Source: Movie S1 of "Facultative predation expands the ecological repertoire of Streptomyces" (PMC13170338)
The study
The authors grow the soil bacterium Streptomyces lavendulae YAKB-15, which forms a mycelium, together with the yeast Saccharomyces cerevisiae, and study how the two organisms affect each other using microscopy, transcriptomics, proteomics and metabolomics.

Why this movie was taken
To follow individual cells in a live co-culture. The S. lavendulae strain carries the plasmid pS_GK_ChoD, in which the promoter of choD (a cholesterol oxidase gene) drives GFP, so green reports choD promoter activity. The yeast, strain BY25610, constitutively expresses mCherry (red). Both were pre-grown for 48 h, then mixed in synthetic complete medium in a six-well plate at 30°C. Time-lapse fluorescence microscopy (called confocal in the paper), 20x objective, one image every 10 min for about 24 h. Four panels: top left, green channel; top right, camera image labelled ORCA in the legend (grey); bottom left, red channel; bottom right, merge. White and purple boxes mark two yeast populations to compare. Scale is not given. The file ends on a laboratory and university logo card.

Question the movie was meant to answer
How do the yeast populations, the mycelium and the green and red signals change over time, and do they differ between places in the field?

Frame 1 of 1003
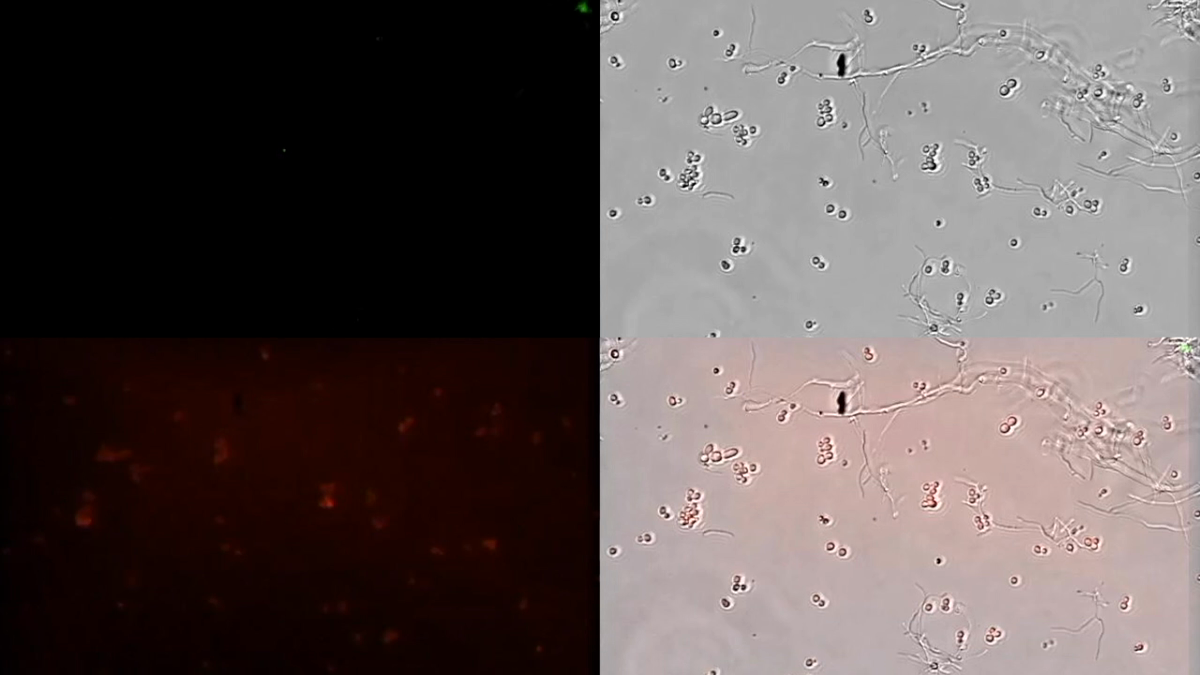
Two microbes with very different ways of growing have just been put together. *Streptomyces lavendulae* grows as hyphae, which in streptomycetes lengthen at their tips and branch to form a mycelium. *Saccharomyces cerevisiae* multiplies by budding, with each daughter swelling from its mother before separating. Here the yeast are sparse, as single cells, mother-bud pairs and small clusters, and open medium remains for both partners to grow into. The hyphae range from short, isolated branched fragments to a long strand leading into a looser network, and some yeast already lie against them.

The choD reporter asks when and where the bacterium turns on its cholesterol oxidase gene. Yeast membranes contain ergosterol, a possible substrate, and earlier work on this strain linked yeast cells to higher ChoD production. GFP reports promoter activity, however, not secreted enzyme or damage to yeast.

At the start, nearly all hyphae lack detectable GFP, including those touching yeast, so contact alone has not yet produced a visible response. The exception is a dense mycelial clump at the field's edge, whose signal probably dates from pre-culture. Yeast mCherry is weak and varies between cells; uneven background haze limits comparisons of brightness between places. Whether the yeast are dividing cannot be judged from one frame.

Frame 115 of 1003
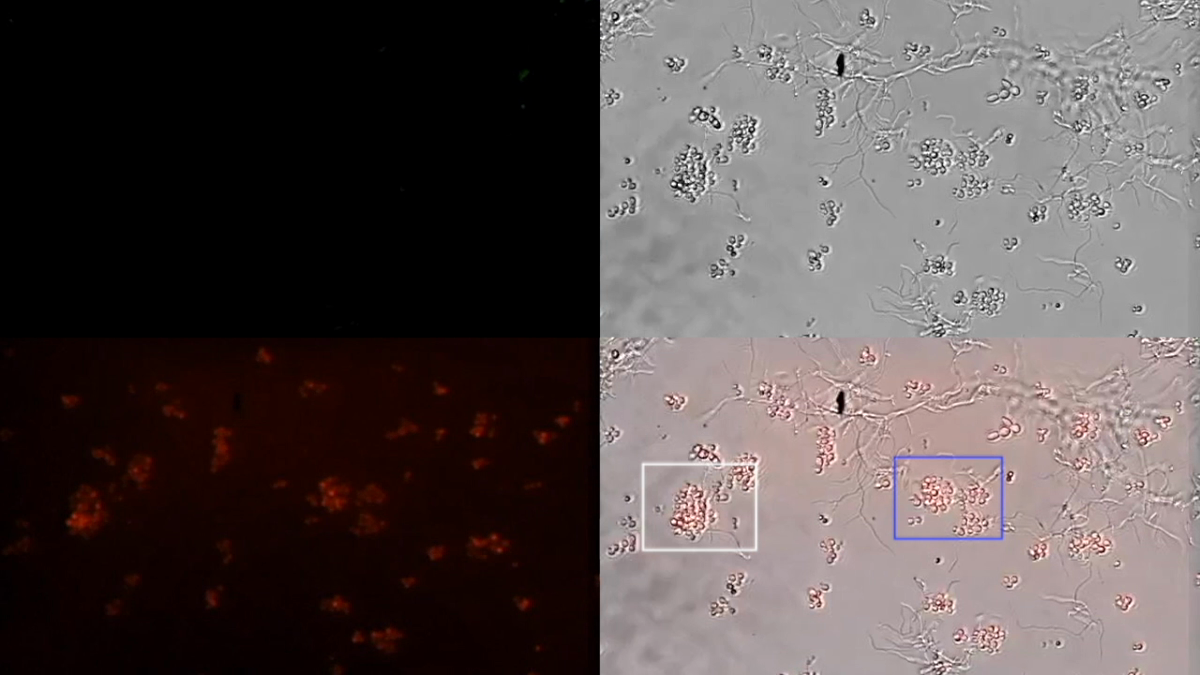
Both partners have resumed growth in the fresh medium, and neither visibly holds the other back yet. The yeast change little at first, then bud faster, as expected of cells leaving the stationary phase after 48 h of pre-culture. The white- and purple-boxed groups each grow from roughly ten cells or fewer in their main cluster to a few dozen. The daughters stay beside their mothers, so the clusters are probably mostly local families. Some isolated yeast add only a few cells, perhaps because they left dormancy later. Total mCherry rises with cell number; stacked cells make any gain per cell hard to judge.

*Streptomyces* hyphae lengthen and send side branches off the main strand into open medium, and even the short filament in the white box extends. Growth and contact with yeast still bring no broad choD promoter activity: only a faint GFP spot shows in the network. The bright edge clump's signal has gone, through fading or movement out of view or focus.

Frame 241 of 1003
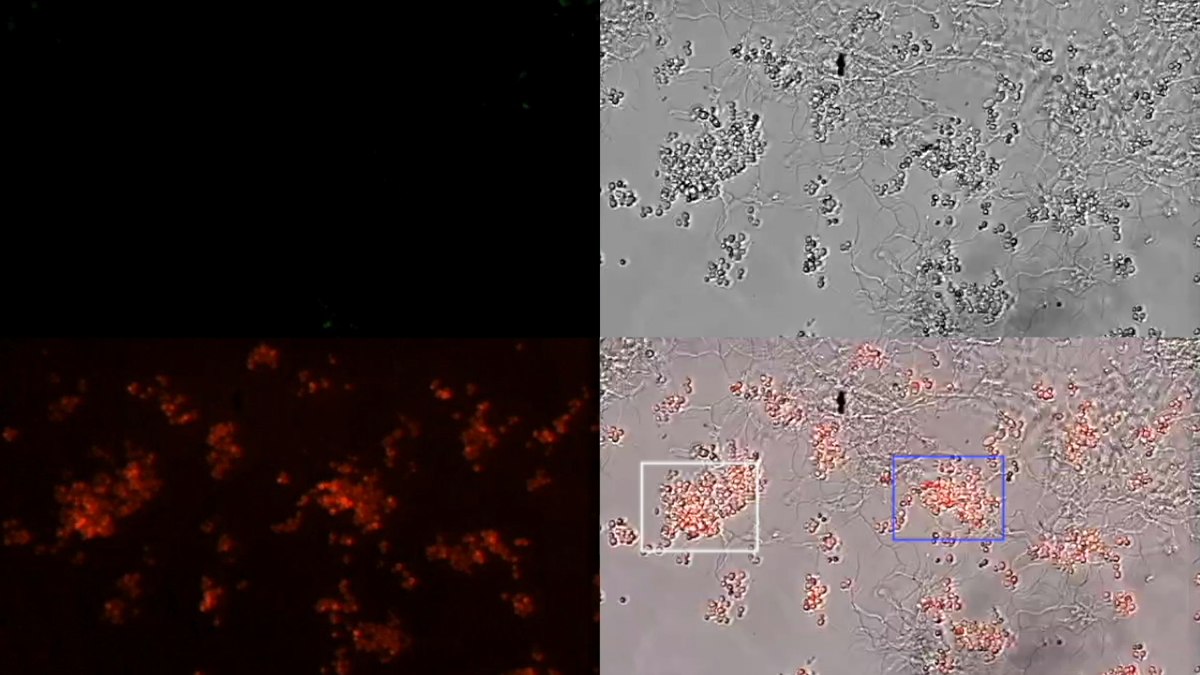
Both organisms are still growing, and they are beginning to occupy the same space. Continued budding fuses neighbouring yeast families: in the white box the main cluster meets the group beside it, and in the purple box three clusters become one. These populations are therefore no longer single families. The white-boxed one becomes the larger continuous mass, while some small groups elsewhere gain few cells. mCherry brightens most where yeast are crowded, so stacking could explain much of the rise.

*Streptomyces* thickens its network by extending and branching into the gaps, turning the sparse strands above the purple box into a mesh that reaches its yeast. The white-boxed yeast still border more open medium. That difference could later matter for competition or exposure to secreted products, but yeast among the hyphae also keep multiplying, so no inhibition is evident yet.

GFP remains limited to a few faint spots, mostly near the field's edges. Denser mycelium and closer contact have still not switched on choD broadly.

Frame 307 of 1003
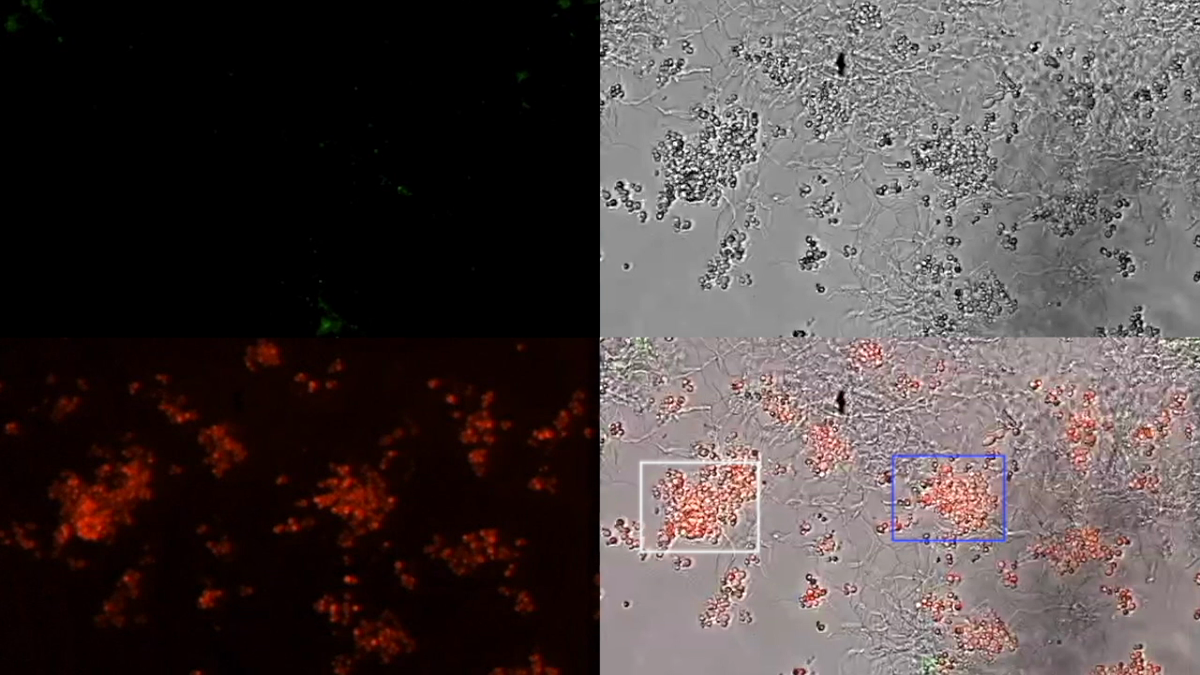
The bacterium is beginning to turn on choD, in patches of its mycelium rather than everywhere. GFP rises gradually in dense mycelium at the lower edge, next to a yeast cluster, and in both upper corners, while weak specks appear along hyphae elsewhere, including beside the purple box. The persistence and growth of the main patches favour new promoter activity over flicker. Most hyphae, even many touching yeast, remain dark, so the trigger is probably not simple contact. Local crowding, nutrient depletion, hyphal age or accumulated yeast products could each explain the pattern.

*Streptomyces* keeps filling gaps with branches, most clearly in the mesh at the lower edge. The boxed yeast clusters now spread little; they become more compact, and mCherry strengthens especially in the white-boxed one. Budding may be slowing, or daughters may be piling upward, and these views cannot separate the two. No yeast lysis or loss of mCherry is evident near the GFP-positive mycelium. The drifting dark haze on the right limits brightness comparisons there.

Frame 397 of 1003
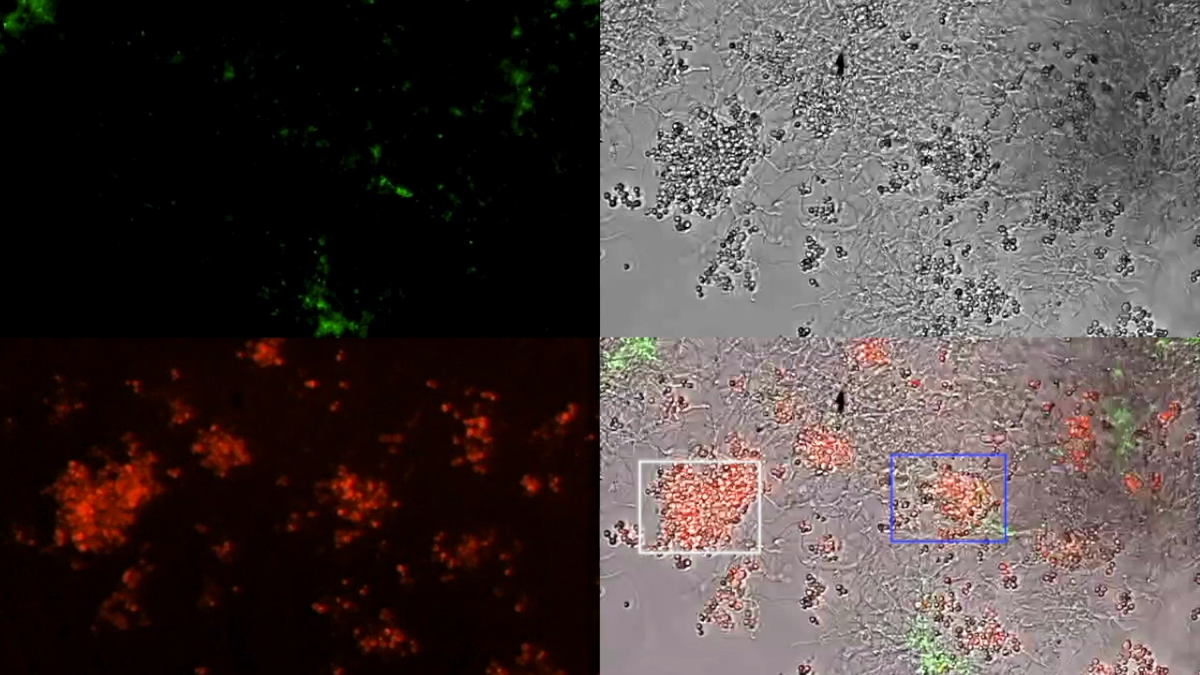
Two responses now develop together: choD promoter activity spreads through the mycelium, and the yeast populations begin to diverge. GFP strengthens gradually, then more clearly late in the interval, in the lower-edge mesh, both upper corners, the mesh between yeast clusters on the right, and hyphae at the purple box's lower corner. Existing patches expand while new specks appear, but much of the mycelium remains dark, so its regulation is still local.

The white-boxed yeast fill the gaps in their cluster and stay bright. In the purple box, mCherry retreats to a smaller core although outer cells remain visible, suggesting lost fluorescence rather than complete lysis. Reduced synthesis, protein loss, leaky membranes, bleaching or focus could explain this. Nearby GFP makes bacterial damage plausible, but small yeast groups at the left, far from GFP-positive hyphae, also dim. ChoD therefore cannot be assigned as the cause; a diffusible product, starvation or better protection within large clusters remains possible. Haze weakens the comparison on the right.

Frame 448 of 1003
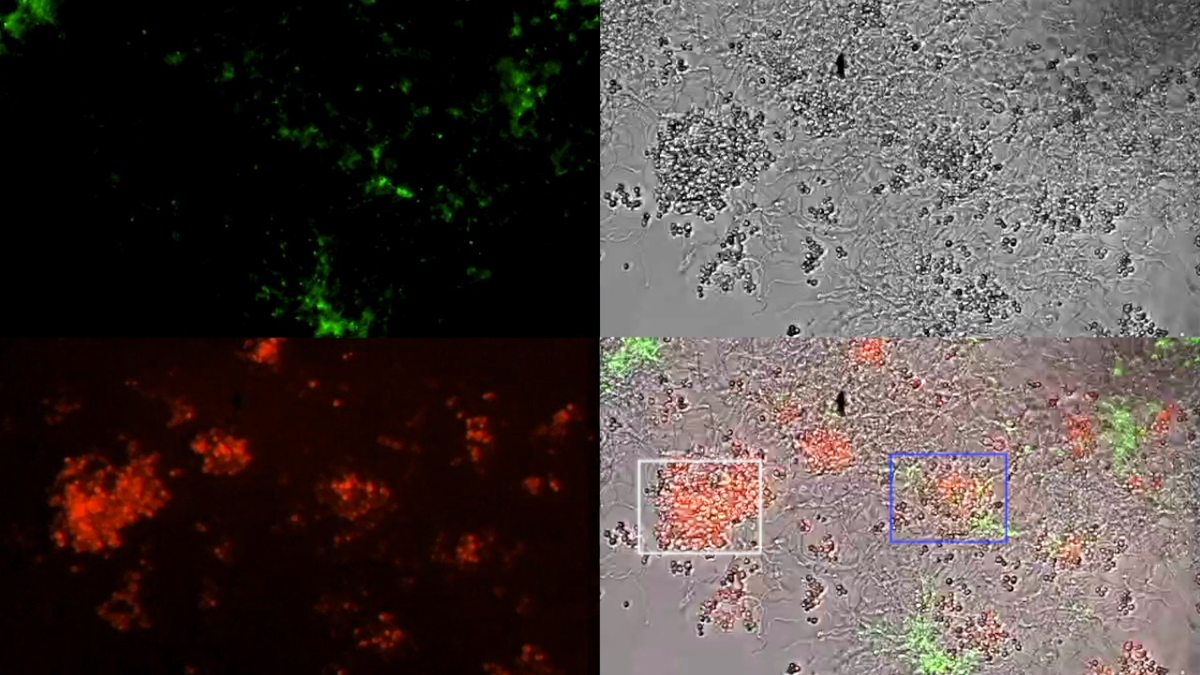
The choD promoter is now active in more of the mycelium, most clearly late in the interval, and the two boxed yeast populations diverge further. GFP-positive hyphae now flank the purple-boxed yeast on two sides, with a new patch at the upper left joining the growing one at the lower right. The lower-edge and right-hand patches also spread outward along the mesh, as expected if neighbouring hyphae switch on choD in turn or active hyphae extend.

The purple-boxed yeast keep losing mCherry although their cell bodies remain, so protein loss or reduced synthesis still fits better than wholesale lysis. Yeast beside the right-hand patch also dim even as the haze thins, making shading an unlikely cause there. The white-boxed yeast stay bright, and their cluster edges slightly outward on the mycelium-facing side, probably through continued budding; nearby hyphae show little GFP. This strengthens the spatial link with choD activity, but dim groups far from GFP still argue against ChoD as the sole cause.

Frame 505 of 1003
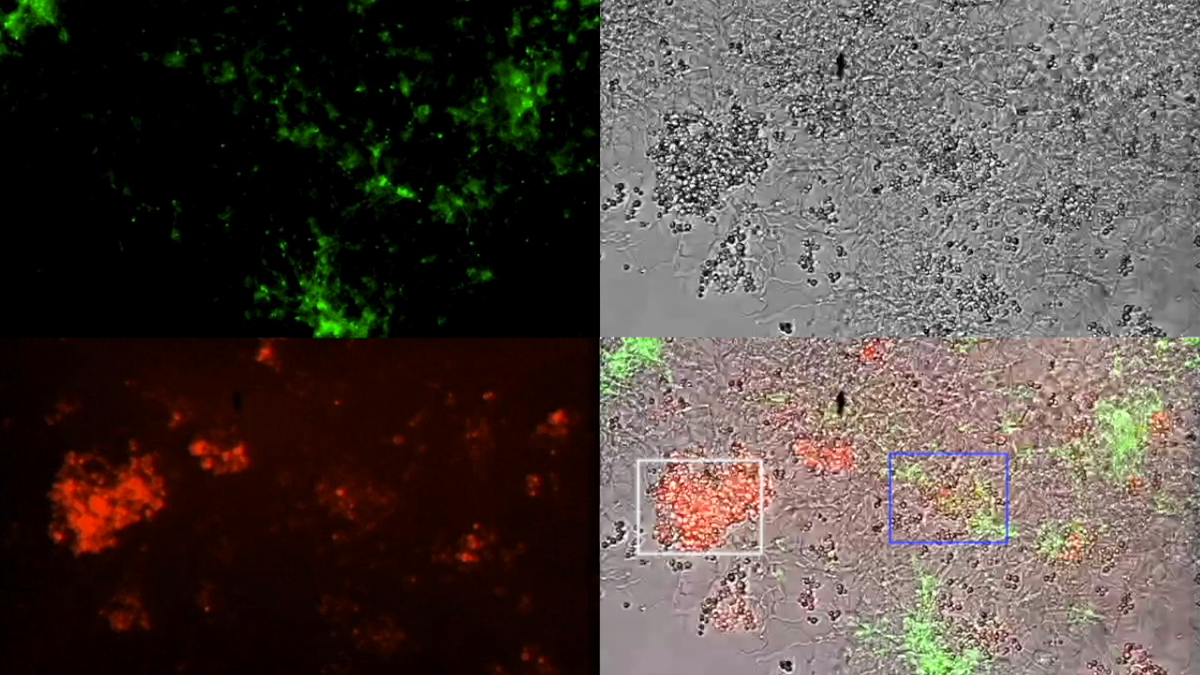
Yeast embedded in the mycelium lose mCherry while those in the large white-boxed cluster still gain it. The purple-boxed population fades steadily to a few weak cells, and the groups at the lower edge and on the inner side of the right-hand GFP patch also dim. Their cell bodies largely remain, so this still looks like protein loss or halted synthesis rather than widespread lysis, though a diffuse glow rising between cells in the mCherry channel could include leaked protein. The white-boxed core brightens by roughly 15%, which argues against uniform bleaching and suggests its cells still accumulate mCherry, even as the cluster's outward growth nearly stalls. Large clusters may shelter their inner cells or keep making mCherry longer.

*Streptomyces* increases choD promoter activity, with the right-hand patch enlarging most and the lower-edge patch revealing more GFP-positive filaments. New specks link patches across the mesh, including around the purple box.

The spatial link is imperfect: yeast on the outer side of the right-hand patch keep mCherry despite touching it, while distant groups at the left, far from GFP, are already dim. Diffusible bacterial products, nutrient shortage and differing yeast condition remain plausible.

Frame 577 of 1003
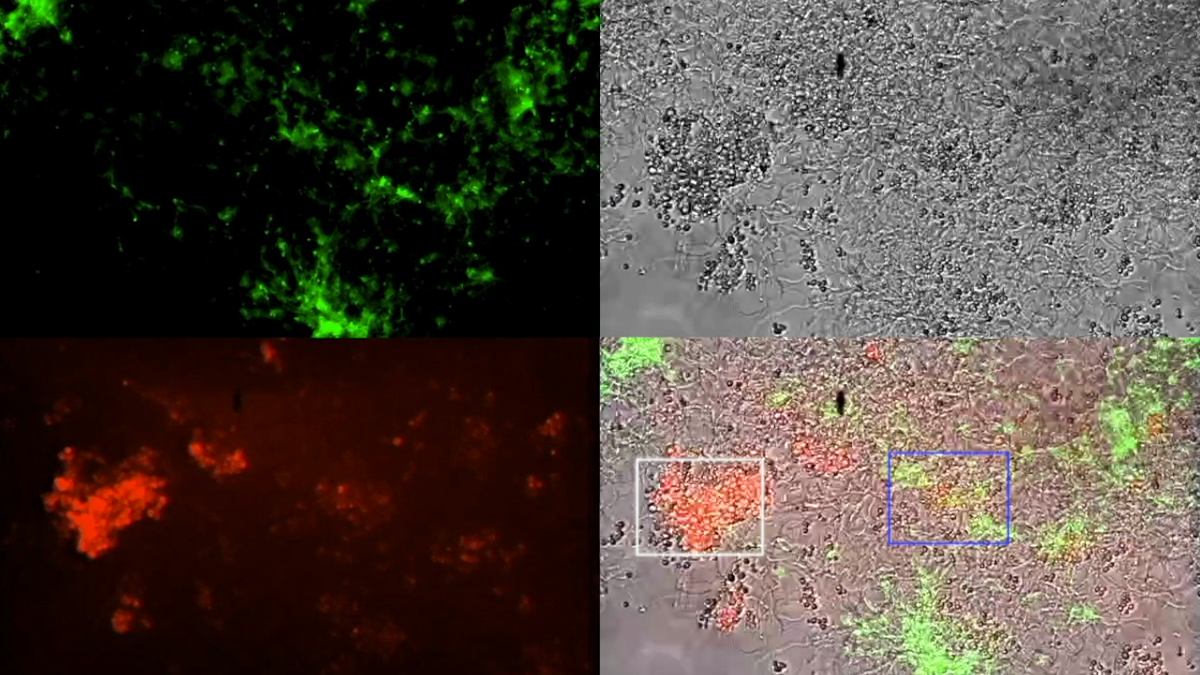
The bacterium keeps recruiting more of its mycelium into choD expression, and mCherry loss now reaches yeast that had held out. At the lower edge, GFP-positive filaments fan outward from the dense core, and the scattered patches around the purple box merge into a more continuous network. Signal also spreads toward the upper right corner; the right-hand patch itself brightens only slightly, with haze over it.

A thin GFP-positive strand now becomes clear along the lower, mycelium-facing side of the white-boxed cluster. That cluster's core brightens a little further, so its cells probably still accumulate mCherry, while its rim recedes and leaves dark cells around a smaller fluorescent body. The small group below it likewise narrows to a few cells that are brighter than before, although its other cell bodies remain. The right-hand yeast that had kept mCherry dim, partly perhaps from haze, as does the cluster below and to the right of the purple box.

Loss from rim to core fits sheltering by crowding, against either bacterial products or local conditions. *Streptomyces* branches still fill remaining gaps, so the yeast's decline is not matched by a general halt in bacterial growth.

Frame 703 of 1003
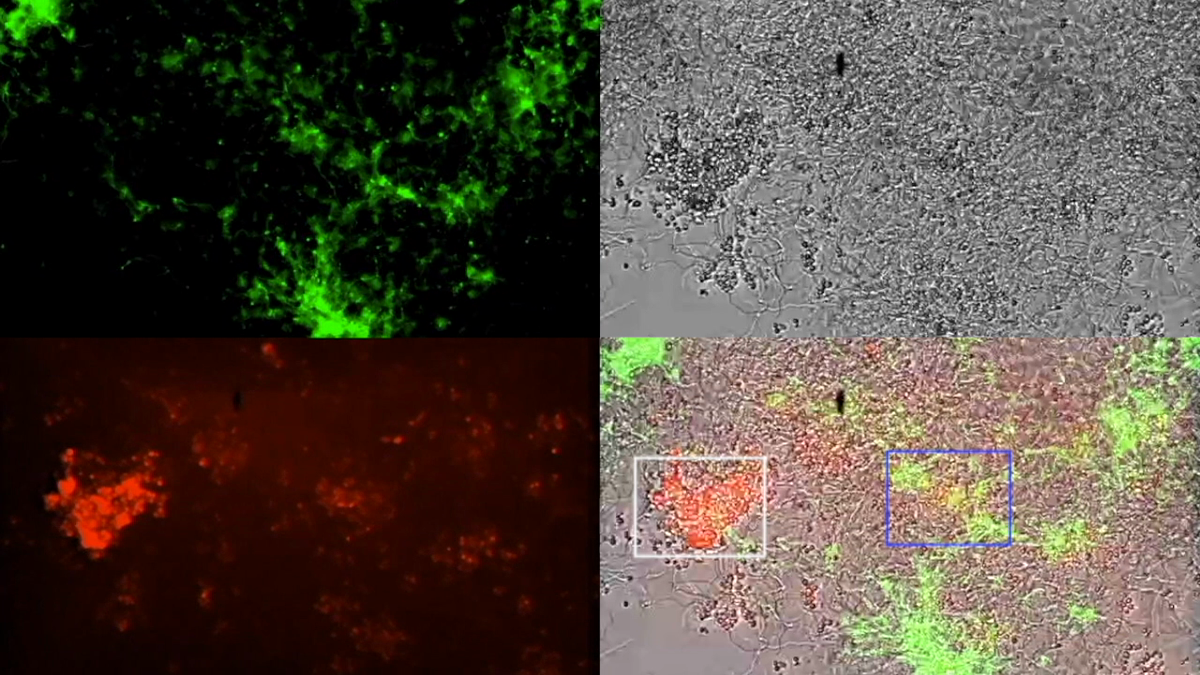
Loss of mCherry now reaches a second compact yeast cluster, leaving the white-boxed population as the only large bright one. The cluster between the two boxes holds its bright core for most of the interval, then loses over half its signal within about 1.5 h, and the small group below the white box also goes dim. So abrupt a change suggests a collective loss of cell integrity or a shared change in conditions more than slow dilution or bleaching. The white-boxed core passes its brightest point while its rim recedes, so crowding may delay the loss, but the fading of the other cluster, where GFP is sparse, shows that strong local choD activity is not required. Purple-boxed yeast have stopped fading and brighten slightly from their low point.

Many yeast among the hyphae and at cluster edges also become smaller or harder to distinguish. Overgrowth may hide some, but shrinkage or lysis is now plausible, so the earlier evidence for intact cells is weaker.

*Streptomyces* sends long hyphae into the open medium at the lower left. ChoD promoter activity strengthens along the white-boxed cluster's lower side and spreads within the right-hand mesh, while the outermost new hyphae remain dark, perhaps because choD switches on in older mycelium.

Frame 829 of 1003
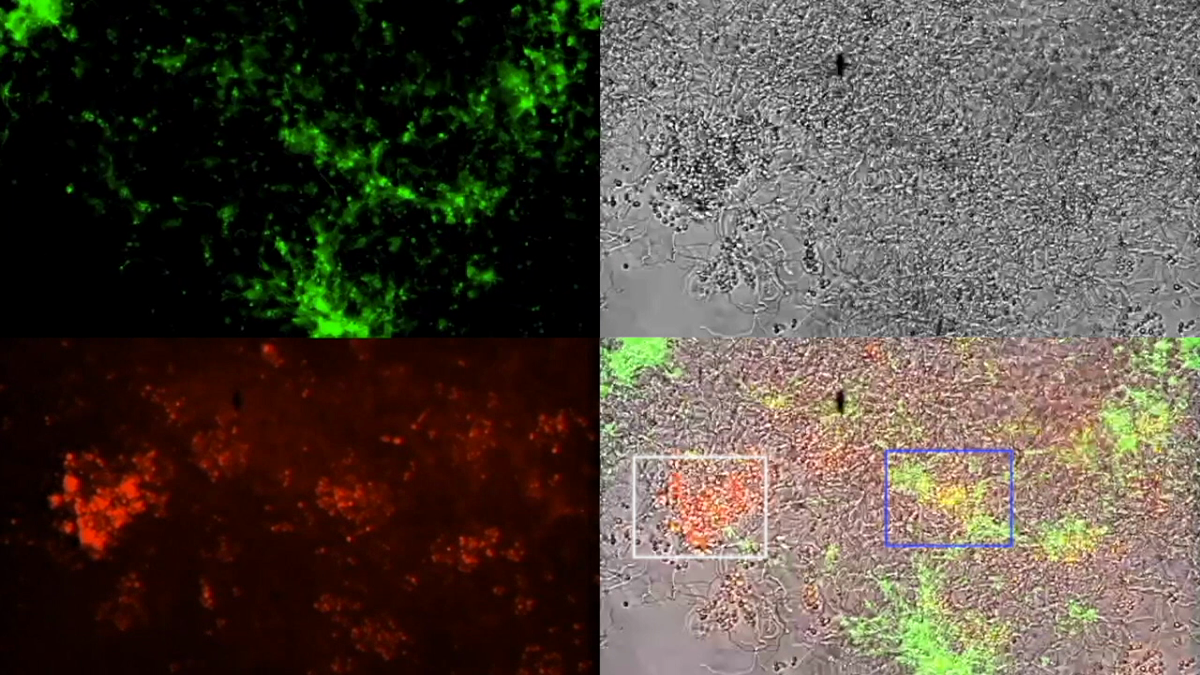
The last bright yeast stronghold now weakens, while yeast that had already dimmed among the hyphae begin to fluoresce again. The white-boxed yeast lose mCherry gradually, mostly on the side and upper part facing the mycelium, so the solid core breaks into separate bright cells beside dim ones. Their bodies also look smaller and less distinct, so shrinkage or leakage may accompany protein loss. Being in a large cluster therefore seems to delay the decline rather than prevent it.

In the purple box and other mycelium-covered groups, signal in the mCherry channel rises by roughly 40-60% above local background, so thinning haze is not the explanation. Renewed mCherry production is possible, but many of the same small, round bodies also start to glow in the GFP channel, which mCherry does not explain: the bright white-boxed core earlier showed almost none there. Autofluorescence of stressed or dying yeast, or uptake of a fluorescent bacterial product, fits better than recovery. Dim yeast at the far left, outside the dense mycelium, do not brighten.

ChoD promoter activity peaks early in the interval and then slips slightly; the main patches hold their positions, and the strand below the white box becomes more broken. Many new isolated specks lie on yeast, so they need not report choD. Hyphae still extend around the small yeast group at the lower left, mostly without GFP, so growth and choD activity remain separable.

